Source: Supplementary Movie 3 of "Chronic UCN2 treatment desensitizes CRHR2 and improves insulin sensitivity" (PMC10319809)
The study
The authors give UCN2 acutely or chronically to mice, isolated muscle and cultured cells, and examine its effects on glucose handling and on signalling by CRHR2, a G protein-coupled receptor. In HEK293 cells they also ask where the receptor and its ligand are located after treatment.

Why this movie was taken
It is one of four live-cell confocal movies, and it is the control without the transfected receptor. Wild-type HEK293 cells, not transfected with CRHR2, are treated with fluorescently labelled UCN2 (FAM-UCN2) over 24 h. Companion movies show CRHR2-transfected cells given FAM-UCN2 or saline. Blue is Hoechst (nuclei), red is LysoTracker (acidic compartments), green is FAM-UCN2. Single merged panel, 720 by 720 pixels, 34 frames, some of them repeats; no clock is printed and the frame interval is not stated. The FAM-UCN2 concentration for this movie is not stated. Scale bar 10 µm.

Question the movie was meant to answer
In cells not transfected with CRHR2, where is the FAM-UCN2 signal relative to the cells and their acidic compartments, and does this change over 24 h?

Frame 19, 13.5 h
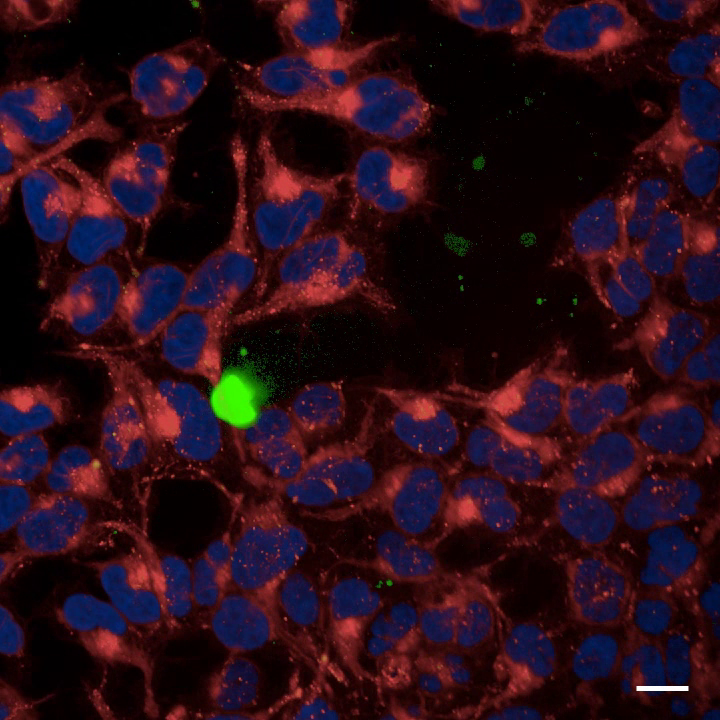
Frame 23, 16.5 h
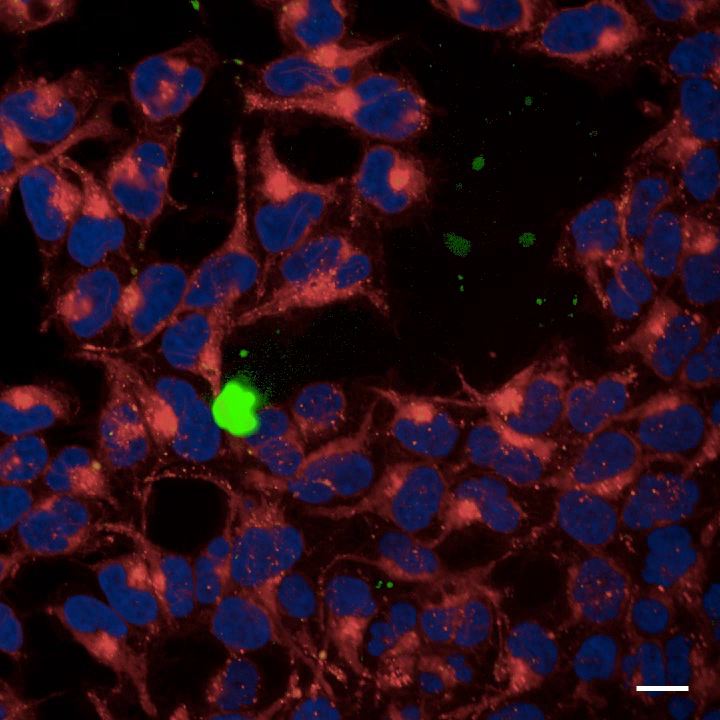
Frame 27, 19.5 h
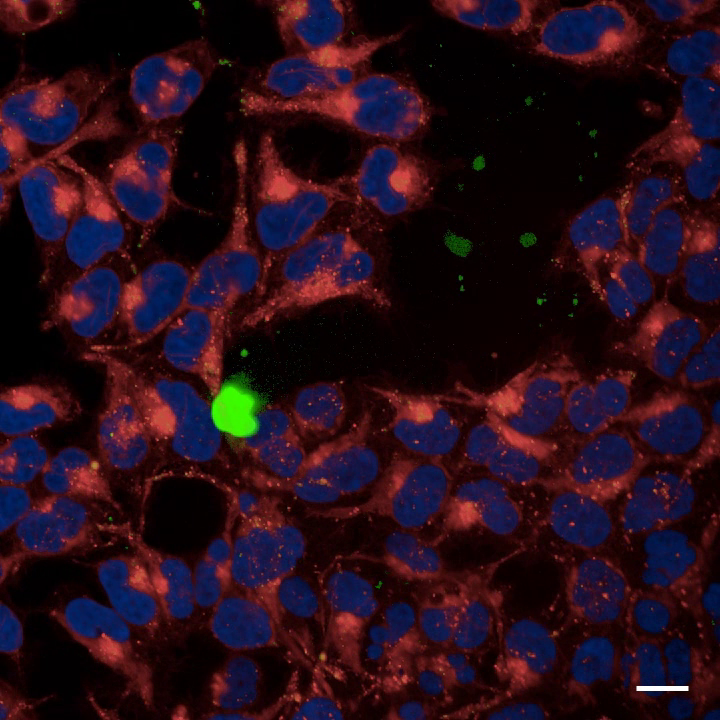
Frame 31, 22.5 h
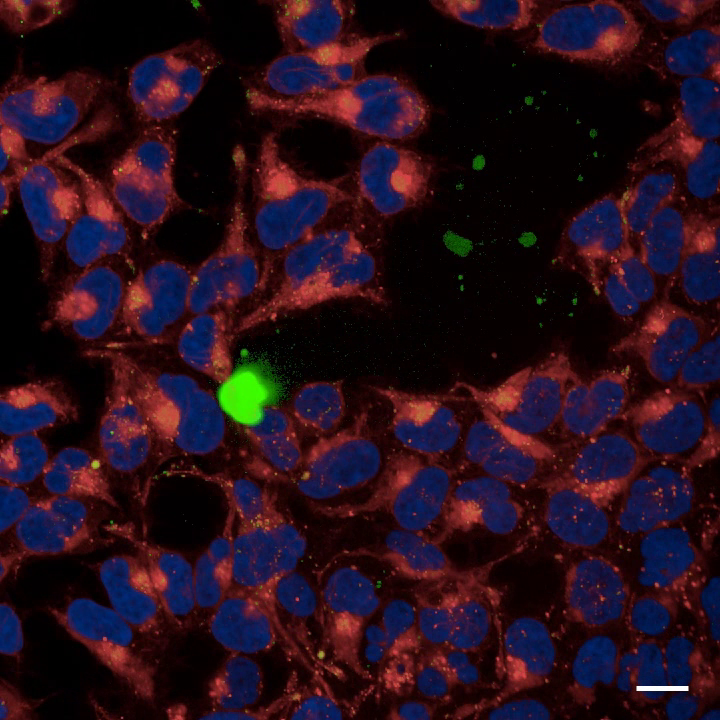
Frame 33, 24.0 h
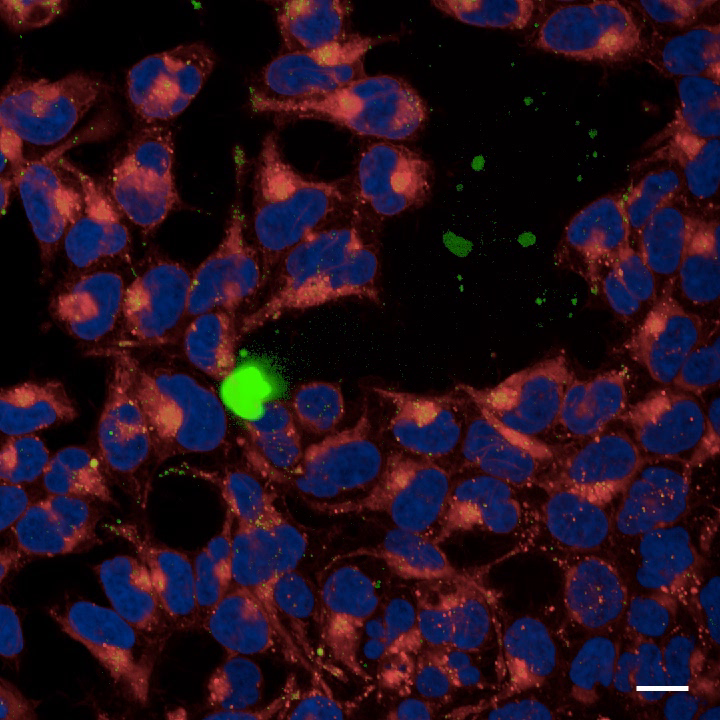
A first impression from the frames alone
A cluster of FAM points builds up on a stalled process and stays in place when the process loses its LysoTracker signal. Seen in frames: FAM points appear in the bulb and shaft from 17.2 h. By 23.2 to 24.0 h a grape-like group remains where the bulb was, while vesicular and diffuse LysoTracker signal there is almost gone. Similar clusters are not scattered across the bare gap on either side, so the points follow the cell's footprint rather than uniform sticking to the dish. Established knowledge: retracting cells can leave adhesive membrane, retraction fibres and migrasome-like vesicles. Inference: peptide may be concentrating on membrane or matrix the cell leaves behind, a receptor-independent sink that counts as lysosomal overlap while the process lies above it. A focus drop below the process is the main rival.

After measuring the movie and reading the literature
Late green dots on one cell arm
In one cell without the hormone receptor, green dots gather late on a thin arm, but the arm's red dye fades and comes back with signs of focus change, so the film does not show that the cell withdrew and left labelled hormone behind.

What could not be tested comes first: there is no z-stack, membrane marker, surface quench or matched retracting process, and the event is one process in one movie.

Green points do build up on this process. They are absent at frames 19-21, clear from frame 25 and strong at frames 31-33, at stable positions. Six peaks lie in the old footprint at frame 33 and none in the bare gap to its left.

The process was not shown to leave. Its red signal falls to 43 at frame 25, returns to 73 at frame 29 and falls to 28 at frame 33. The swings follow the red of the bare dish and the size of the nuclei, even with the time trend removed (r=0.95 and -0.81). A faint shaft remains at the end and the bulb does not move late in the movie. A change of focus, or of the process's height in the focal plane, explains this best.

That explanation has limits. Only 138 of 279 thin blocks elsewhere brighten at frame 29, 62 of 279 follow the dish red closely, and only 11 of 279 lose as much red as the bulb. A fit on nuclear area leaves part of the loss unexplained. Focus is therefore not shown to dim thin processes across the field, and real thinning may contribute. I also withdraw my inference that the points sit above the glass: 11 of 12 dish deposits dim at frame 29 just as the points do. The points could lie on, in or beneath the process.

Nor is their content settled. In the one saline movie, red vesicles also turn yellow late, from 0.3-0.5% to 6.0% of vesicle pixels, against 2.7% here. Late green in acidic vesicles is thus no proof of peptide. Purely green peaks at cell edges are commoner here (30 of 64) than in saline (4 of 30), which favours some stuck peptide, though display gains are unknown. The paper's main contrast stands: red-vesicle pixels turn yellow in 40-59% of cases in the two receptor movies.

The paper does not report the cluster. Its Fig. 4F 24 h panel shows the process still red with an orange-tinged bulb, and Supplementary Fig. 3 is dose-response. The nearest opened precedent is WGA labelling of migrasomes; no left-behind membrane is shown here.

Verdict: the points are seen; the withdrawal, the sink and the peptide identity are not established. A z-stack with a membrane dye, plus trypan blue quench and untransfected saline cells, would decide.

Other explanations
1) Points are peptide particles stuck on or in the process (about 50% for their origin). For: purely green edge peaks 30 of 64 here against 4 of 30 in saline at f33; green dish deposits. Against: gains and cell shapes unmatched; no surface quench.
2) Points are FAM-independent lysosomal green: autofluorescence, dye breakdown or crosstalk (about 40%). For: in saline, yellow share of red-vesicle pixels rises from 0.3-0.5% to 6.0%, against 2.7% here. Against: edge result above; saline process stays mostly red; green points match earlier red vesicles no better than shifted controls (f29 r=0.37, shifted maximum 0.44).
3) Membrane or matrix left by retraction, migrasome-like (about 10%). For: stable, within the footprint, unusually large red loss (11 of 279 blocks as low), points dim at f29 together with 11 of 12 dish deposits. Against: red returned at f29, residual shaft at f33, no late withdrawal. No membrane marker.
4) Real thinning or acid loss in the process without withdrawal (about 20% as main cause of red loss). For: loss beyond the nuclear-area fit. Against: f29 recovery.
5) Uniform sticking (<5%): 0 peaks in the left gap at f33.
6) Display merging: dark holes in red under green points contribute locally.

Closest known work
Nearest opened: PMC6389894, fluorescent WGA kept in the medium labels migrasomes strongly and retraction fibres weakly in live cells, with Tspan4 overlap. Same: an added fluorescent ligand marking left-behind membrane. Different: lectin, marker, real retraction. PMC11473597 (passages opened): migrasomes carry cell-made signalling molecules. PMC10319809 (opened): source, reports no binding or uptake. PMC3520979 and PMC5566500 (not opened, leads only): peptide or protein aggregates at the cell surface. Left as new: only a possible receptor-independent build-up of FAM-UCN2 on 1 process, unproven.

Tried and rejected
Withdrawn: my earlier inference that the points lie above the glass, because green dimmed at f29. Dish deposits dim too (11 of 12), and detrended bulb green against nuclear area is only r=0.52, against 0.97 before detrending. Also weakened: the claim that other processes dim together; true for two hand-picked neighbours, but not for most thin blocks, and a lower-left hole rim did not dim. Fixed-ratio green excess replaced by three-colour unmixing. Half-maximum tip position unstable. Vesicle-coincidence test inconclusive. Dye photoconversion: no direct open report found.

